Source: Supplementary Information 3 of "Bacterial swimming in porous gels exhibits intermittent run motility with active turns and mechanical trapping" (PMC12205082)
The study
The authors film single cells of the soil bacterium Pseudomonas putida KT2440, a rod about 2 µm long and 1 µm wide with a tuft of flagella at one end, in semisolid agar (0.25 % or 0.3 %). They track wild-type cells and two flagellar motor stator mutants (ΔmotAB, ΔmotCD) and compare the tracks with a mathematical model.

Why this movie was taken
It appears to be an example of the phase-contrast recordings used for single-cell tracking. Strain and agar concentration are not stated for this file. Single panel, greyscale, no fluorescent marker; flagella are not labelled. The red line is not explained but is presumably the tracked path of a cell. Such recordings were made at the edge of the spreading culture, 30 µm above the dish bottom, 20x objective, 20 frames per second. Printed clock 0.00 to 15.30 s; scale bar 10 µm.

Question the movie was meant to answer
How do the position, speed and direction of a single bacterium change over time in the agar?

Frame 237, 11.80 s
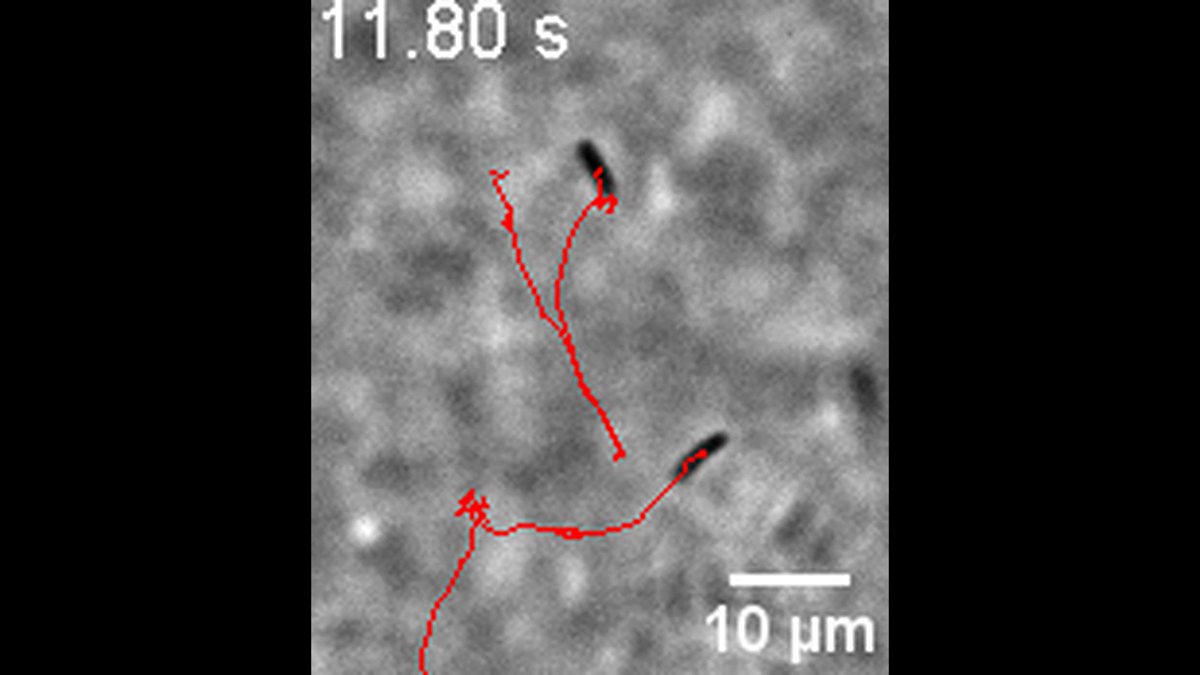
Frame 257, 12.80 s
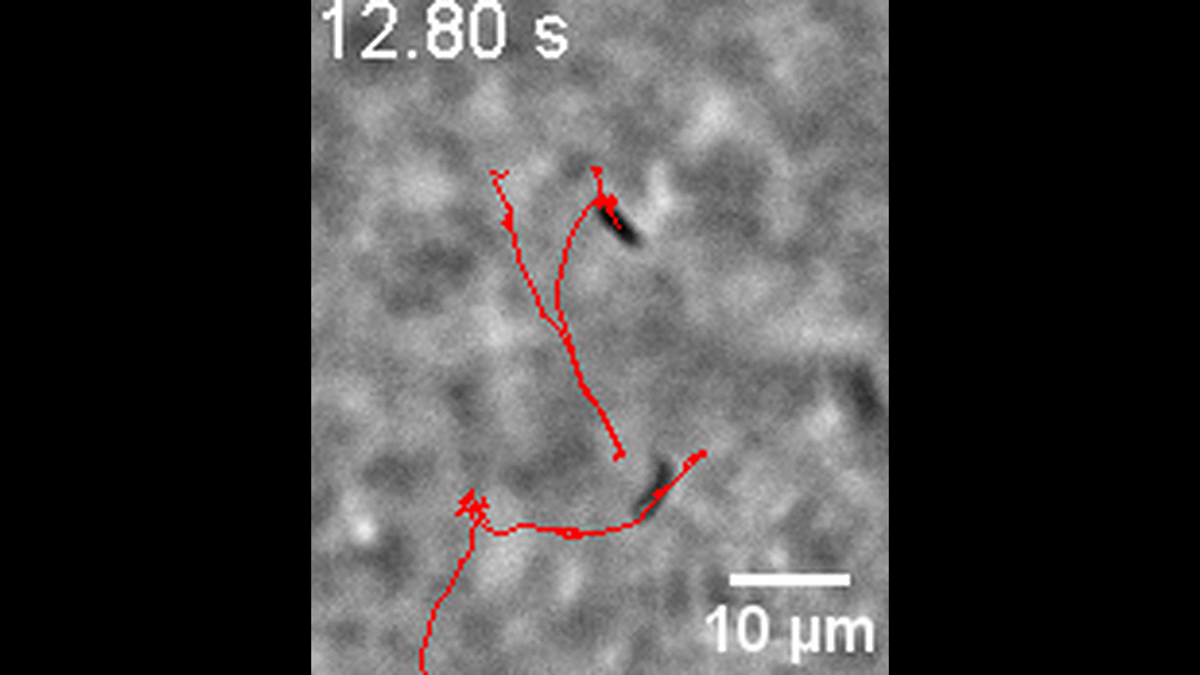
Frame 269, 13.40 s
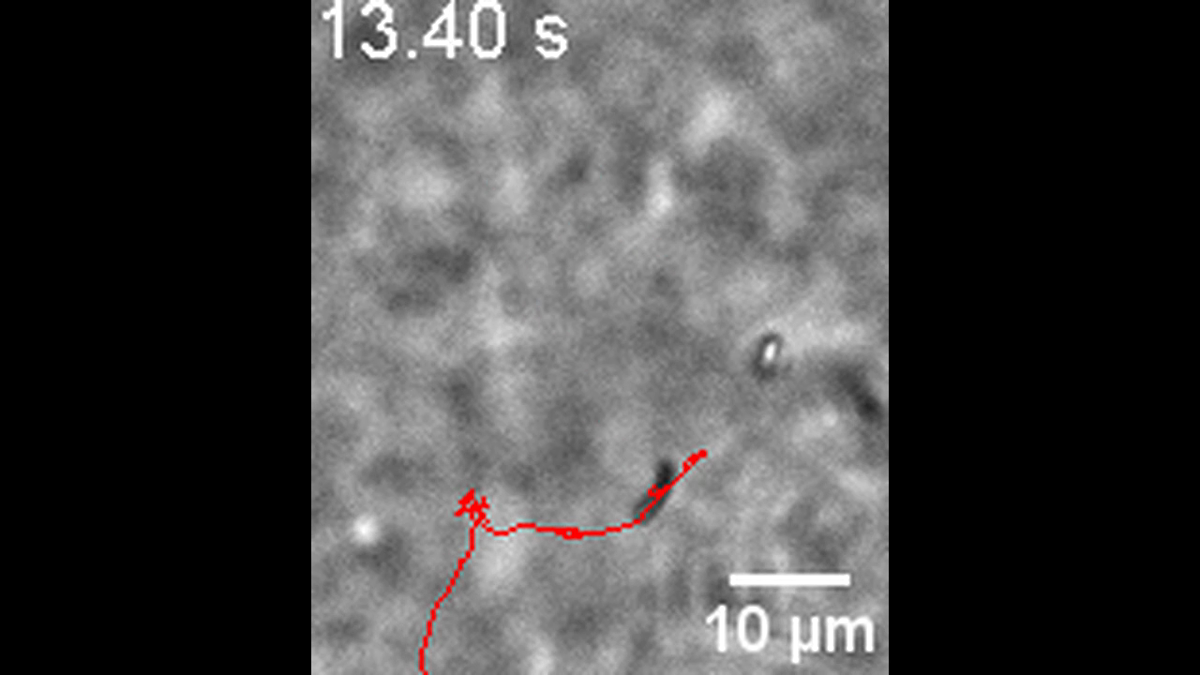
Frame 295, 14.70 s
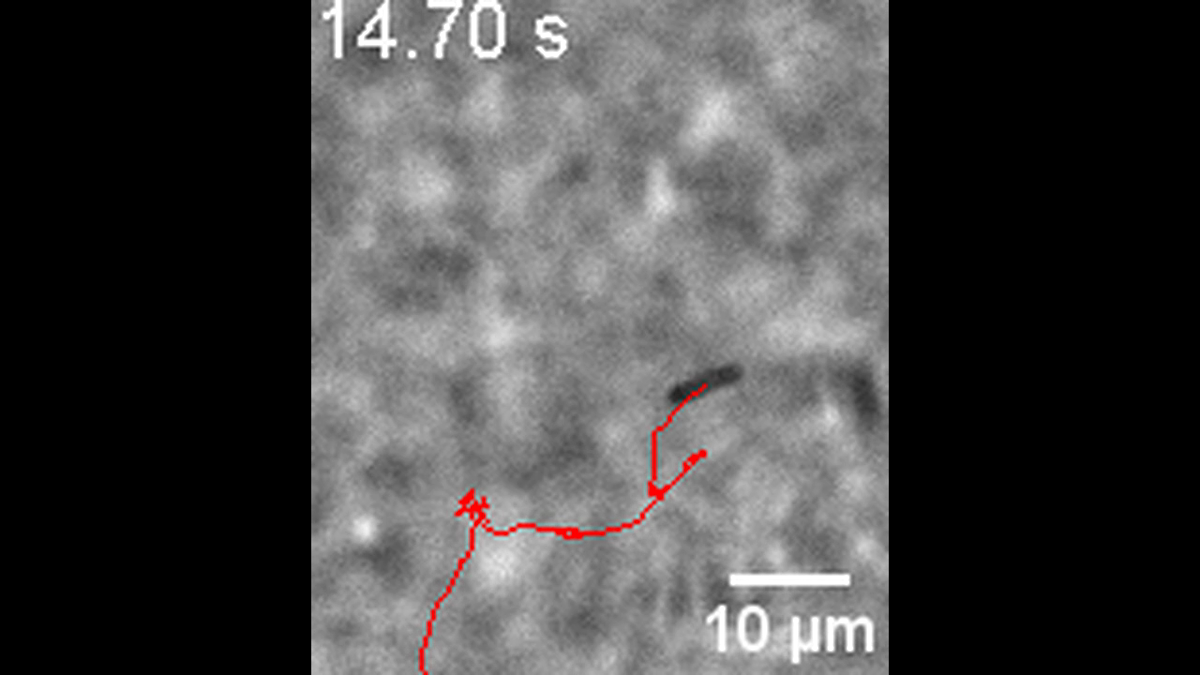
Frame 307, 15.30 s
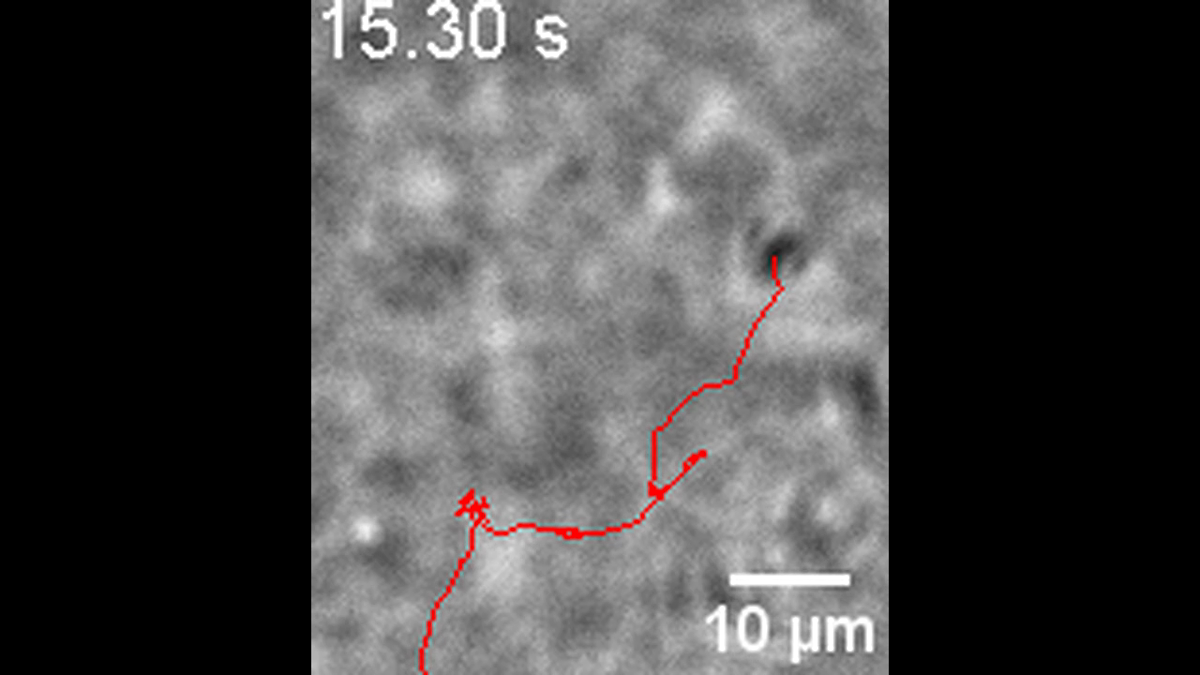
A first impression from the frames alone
The long cell bends near mid-body and its front half turns into a new route while its rear half stays on the old path. Seen: the body is almost straight at 12.65 s. It is then visibly kinked from 12.80 s and most strongly near 13.95 s, with a darker front half pointing along a new heading and a paler rear half still lying on the entry path. By 14.40 s it is straight along the new heading, and it then runs that way with the same end in front. The bend grows over about a second, unlike the frame-to-frame curvature flips seen earlier in this cell. Inference: a cell about 6 µm long may be near division, and a compliant division site could act as a hinge that lets the front probe a side pore while the rear is gripped. Two daughters still joined, or a rigid curved cell rolling and tilting, could look similar. Steering by a mid-body hinge is not covered by the background.

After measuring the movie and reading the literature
Bent bacterium appears to turn front half first
One long bacterium stuck in a gel looks bent for over half a second, its front half pointing roughly along the way it then leaves, but the same cell looks just as bent at other moments without leaving that way, so it may be a naturally bent rod rolling over rather than a cell steering with a hinge.

The tests that would settle this, depth imaging and a label for the division site, cannot be run on this recording. What follows rests on one escape of one cell, with a looser counterpart in another movie.

A soil bacterium trapped in agar must find another way out. The first reader saw a long cell bend in the middle, its front half turning into a new route before the rear followed, and suggested a soft division site acting as a hinge.

The bend is there. In 12 of 12 frames from 277 to 288 it has the same sign, averaging 31 degrees in a hinge model and 37 in an arc model. The front half points to about 90 degrees, the rear to about 60. A straight cell in MOESM5 stays within 17 degrees. The cell then straightens near the front's heading and leaves.

How it arises was misread. The bend does not build steadily: it appears at frames 257-258, reverses to -56 degrees at 260, and the body is straight at 261. It returns irregularly, and the front tip moves to its final place within about 0.2 s, around frames 276-280. Nor is it special to this escape: the cell holds -48 degrees in frames 240-244, then retreats.

A body equally bent to both sides, passing through straight and then sticking in one pose, is what a rigid bent rod would show when rolling and then jamming. I prefer that at about 55%. Against it, the hinge model fits best in 12 of 12 frames, the last change is quick, and no regular roll was shown. A division-site hinge stays at about 20%, but its place was bounded in the fit, the overlay covers it, and no constriction is visible.

MOESM4 is the counterpart, 1 of 4 other movies. A cell of about 9-10 um goes from straight to a 47 degree kink in 0.2 s and later leaves on that side, but its bend fades and reverses before the exit. Across both cells, 2 of 4 sustained bends were followed by departure to that side, 1 of 4 directly.

The parts of the source paper that I read treat each cell as one axis; Figs 2, 4 and 5 and the supplement's figure pages were not viewed. The nearest work has flagella, not the body, probing side pores; long E. coli act as rigid rods. Eight searches found no report of mid-body steering, which is weak evidence of absence.

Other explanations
1. A compliant division site acting as a hinge, front turning first (about 20%). For: kinked model best in 12 of 12 frames; front heading close to the exit; MOESM4 similar. Against: no septum or constriction seen; hinge place bounded in the fit and hidden by overlay; only 2 of 4 sustained bends were followed by departure to that side, 1 of 4 directly; equal bends of both signs elsewhere. Septum untested.

2. Elastic bending of an undivided body by gel contact or thrust (about 15%). For: shape change is fast where the cell meets the gel; filamentous E. coli bend under flow. Against: those cells are far longer; short rods resist bending (background). Forces untested.

3. Two daughter cells still joined, at a fixed or loose angle (about 7%). For: fitted length 4-5 um is about twice the stated 2 um. Against: no gap seen at this resolution. A fixed angle merges with the best explanation, a loose one with rival 1.

4. Overlay, background or optics making the whole bend (about 3%). For: overlay lies on mid-body; two background subtractions misled the fit. Against: kink visible in raw crops; control cell within +/-17 deg.

Two separate overlapping cells: rejected, one body arrives and one leaves.

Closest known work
Nearest opened: PMC13188907, P. aeruginosa in soft agar: the cell body stays confined and reorients while the flagellum swings between neighbouring pores before escape. Same: probing side routes from a trap. Left as new, if real: the body itself kinking, front half first.
PMC12205082 (source, opened in passages): same cells, gel and traps; no body shape found.
PMC13092526 (opened): elongated E. coli in porous devices, called effectively rigid rods. Argues against flexing.
PMC3879274 (opened): filamentous E. coli bend elastically under flow; much longer, not swimming.
PMC12820085 (opened): passage through 1 um channels by flagellar wrapping; the hook, not the body, is the flexible part.
PMC9325389 (search listing only): motile Salmonella doublets.
PMC4541324 (search listing only): Paramecium bends its body to turn in narrow channels; a ciliate.

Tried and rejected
Backgrounds from frames 1-194 and 1-107 left ghost patches that captured one arm of the fit; replaced by a constant local median. A first fit run returned nothing. Rear tracking jumps because the overlay cuts the body in two, so a fixed rear is not claimed from it. First MOESM4 fit failed (length at its limit); redone with a time-median background, where frames after 88 are poor. Single-frame values in 263-276 rejected as unstable. A slow monotonic bend was tested and rejected. Eight literature searches found no direct precedent. Not run: depth, septum, flagella (no such data); midline fits for MOESM1 and MOESM2.

